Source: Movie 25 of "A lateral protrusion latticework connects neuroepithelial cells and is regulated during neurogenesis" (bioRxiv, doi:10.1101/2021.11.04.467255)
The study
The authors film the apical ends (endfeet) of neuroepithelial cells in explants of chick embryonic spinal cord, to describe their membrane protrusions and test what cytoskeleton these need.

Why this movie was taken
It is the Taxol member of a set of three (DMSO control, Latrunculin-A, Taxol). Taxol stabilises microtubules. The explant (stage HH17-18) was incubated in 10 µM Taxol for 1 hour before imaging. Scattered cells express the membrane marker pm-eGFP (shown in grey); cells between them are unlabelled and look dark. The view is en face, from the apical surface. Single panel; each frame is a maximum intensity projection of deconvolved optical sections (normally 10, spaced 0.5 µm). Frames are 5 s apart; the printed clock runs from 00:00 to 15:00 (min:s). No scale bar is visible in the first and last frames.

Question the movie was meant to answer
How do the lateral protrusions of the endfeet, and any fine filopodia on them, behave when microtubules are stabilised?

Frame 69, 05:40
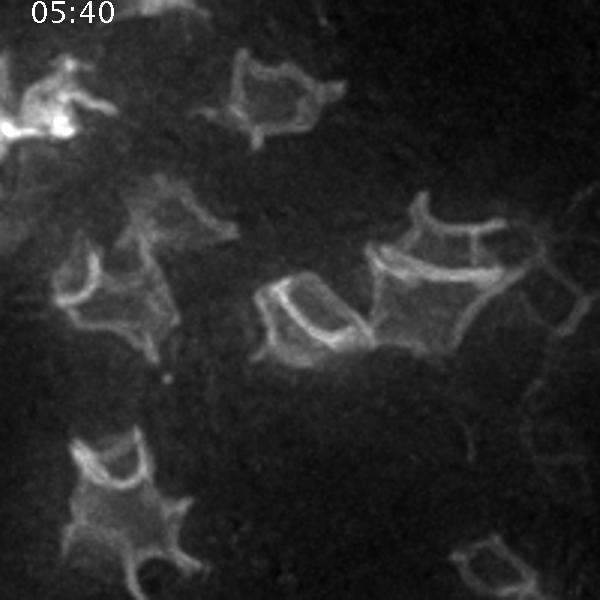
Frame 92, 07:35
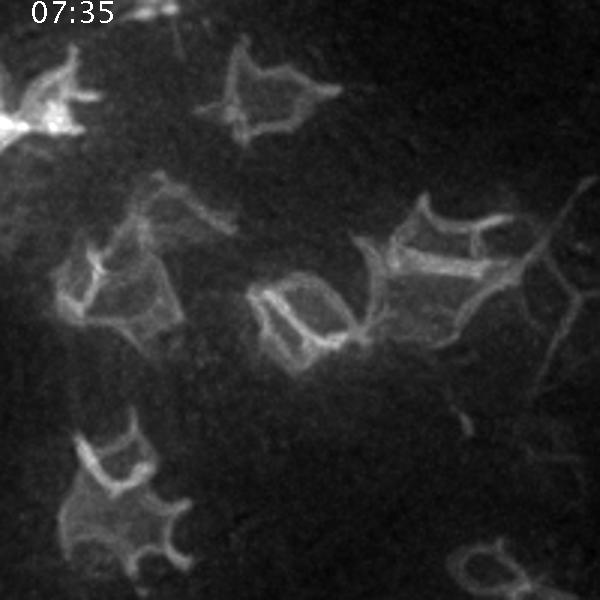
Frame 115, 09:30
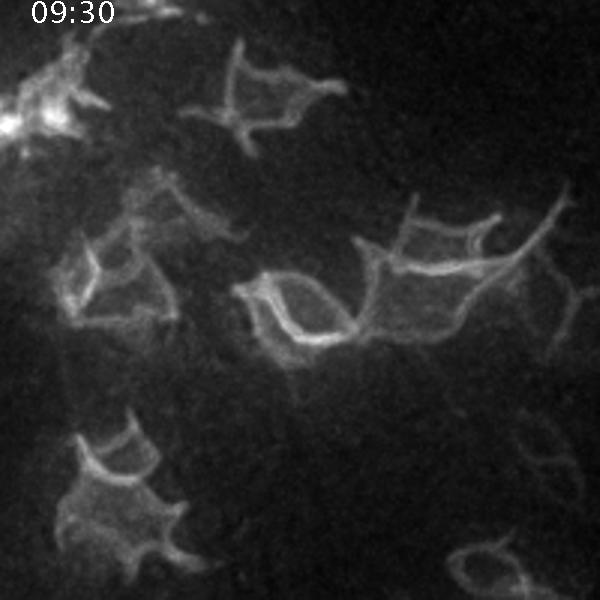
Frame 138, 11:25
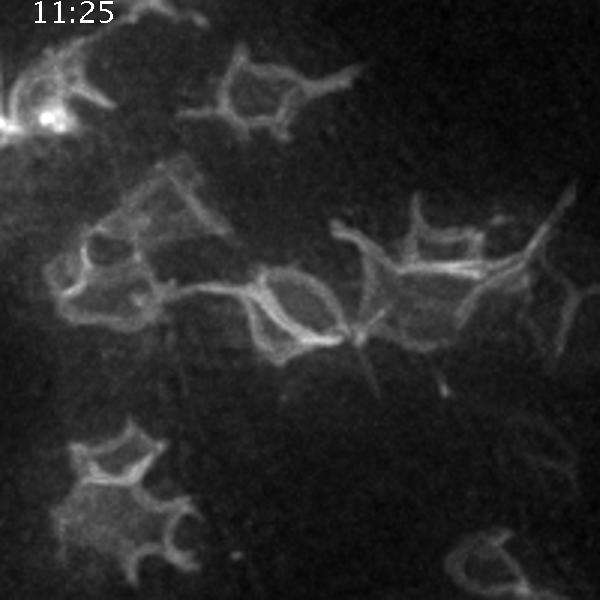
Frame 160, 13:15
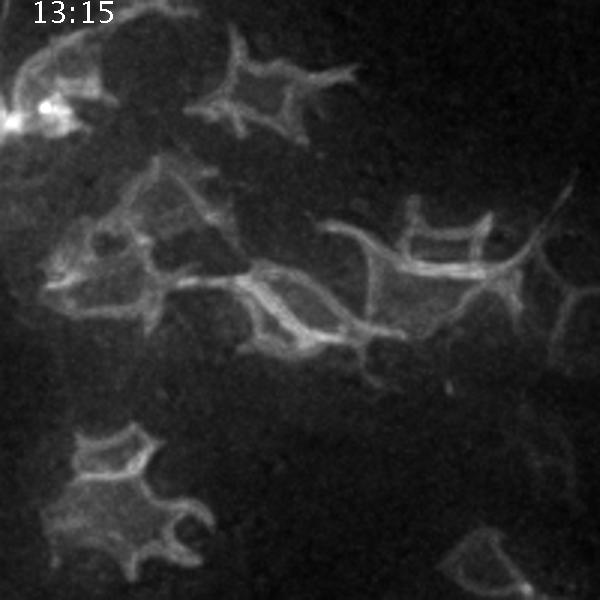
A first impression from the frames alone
Shafts fade while tips hold their place, then reappear along the same line. Seen: the tip stays as an isolated strand or bead while the shaft drops to near background. The far process does this twice (about 04:55-06:40 and 12:15-13:15) and its shaft returns on the same track. Simple retraction from the tip would not look like this. Inference: the tip is held by adhesion, the shaft thins to a tether below detection, and membrane or actin later refills it. A reversible tether would let a cell keep a distant contact while withdrawing most of its material. Loss from the imaged depth, or severing followed by regrowth along the same border, remain possible.

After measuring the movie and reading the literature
Thin cell fingers show reversible gaps
In living chick spinal cord, some thin finger-like extensions of cells seem to lose their middle while an outer piece stays visible and can later rejoin; this also occurs without Taxol, and the movies cannot say whether the finger thins, meets a second cell's finger, dips out of focus or breaks.

What could not be tested comes first: with single-colour projections there is no depth, no way to tell two cells' membranes apart, and no cutting or bleaching. The cause of the gaps is therefore undecided.

Neuroepithelial endfeet send thin processes between their neighbours. The first reader saw shafts fade while tips stayed, then reappear on the same line, and proposed an adhesive tip on a reversible tether.

What is seen: in 4 of 4 processes examined (named by the first reader, not a census) a gap opens while an outer piece remains; 3 of 4 rejoin. It is not drift, bleaching, repeated frames or general defocus. The lower process keeps a weak track across its gap, 4 of 6 segments above the 95% level of empty tissue. But its tip holds only from about frame 58 to 86, and its shaft near the cell only partly returns. The far process gaps twice, frames 58-71 and 144-158, and closes both times on the same line. There a residual shaft is not established: the first gap is below the 95% level in 3 of 3 windows, the second marginal. The central and uppermost cells give one shorter example each, by eye.

The far strand reaches the edge of the field, so its tip or owner is unknown, and its bead is on the cell-facing end. Its signal doubles as the neck empties, and on rejoining is lost without matching gain. This fits a second process meeting the first, or movement in depth, at least as well as a refilling tether; against a second process, the endfoot had grown along this line.

Taxol is not required: 2 of 5 other movies, both untreated, show it in one finger each. Movie 13 also shows two cells' processes meeting with a gap that opens and closes. In DMSO a bead later joined by a shaft had appeared alone, so isolated beads need not come from the shaft. My counter failed its negative control; frequencies are unknown.

Fig 7A uses this movie and marks the isolated strand as a filopodium. The passages read report extension, retraction, tip-to-tip contact and uniform thickness, not gaps. Nearest known: actin-free membrane tethers at pulled HeLa filopodia. What is left as new is only the spontaneous, rejoining gap in these cells.

I judge local thinning likeliest (about 40%), then two processes meeting (25%), depth (20%) and severing (12%). By inference, such gaps could mislead filopodium counts and contact durations.

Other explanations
1. Two processes meeting end to end, the far strand belonging to a cell off the frame: about 25% overall, about 45% for the far process. For: strand reaches the edge, bead on its cell-facing end moves inward then outward, strand signal doubles while the neck empties; in Movie 13 two visible cells' processes meet and a narrow gap opens and closes (1 cell pair); the paper reports tip-to-tip meetings. Against: the process grew from the large endfoot along this line at f17-37; no second cell is seen in the central-cell and Movie 13 fingers. Test needed: two colours; not run.

2. Part of the shaft leaves the imaged depth (about 5 um) or dips under a neighbour: about 20%. For: a bead appears from nowhere in DMSO; neighbour slightly dim at f150-155. Against: neighbour otherwise steady; residual lower track. Test needed: deeper stack; only projections available.

3. True severing and regrowth along the same border: about 12%. For: far gap 1 at noise level, distal movement of the bead f147-151, thick regrowth f76-80. Against: rejoining in 5-10 s at f158-160; residual lower track. Test needed: laser cut; not run.

4. Bleaching, drift, frame defects or scaling: below 3%.

5. Taxol required: contradicted by 2 untreated movies. Whether Taxol changes the frequency is untested (counter failed).

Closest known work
Nearest: PMC6689027 (opened in passages): in HeLa filopodia pulled by a laser-trapped bead, a membrane tether lacking F-actin forms between bead and filopodium tip. Same: a held far end joined by a thin tether. Differs: pulling, cultured cells, tether beyond the actin tip; no spontaneous refilling in the passages read. Left as new here: spontaneous visible gaps that rejoin within seconds to about a minute in neuroepithelial fingers; not the tether itself, which is unproven here.
PMC8995095 (opened in passages): same cells and experiment; tip-to-tip contacts, no gaps described.
PMC11789279 (opened in passages): mouse spinal-cord protrusions extend and retract, 2-min frames; no gaps in those passages.
PMC7018976 (abstract only): model of beaded membrane nanotubes; similar shape, theory only.

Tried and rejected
An automatic isolated-strand counter gave 101 reversible tracks in Taxol, 78 in DMSO and 649 in Lat-A, where no filopodia are seen. It failed its negative control, so no frequency comparison is made. The ridge-test null sometimes included labelled structures (maximum 12-37), so mean and 95% level were used; it was a 5-frame average whatever the window. The DMSO bead was first taken as a repeat and downgraded once its origin was traced. Lat-A is not an informative negative.

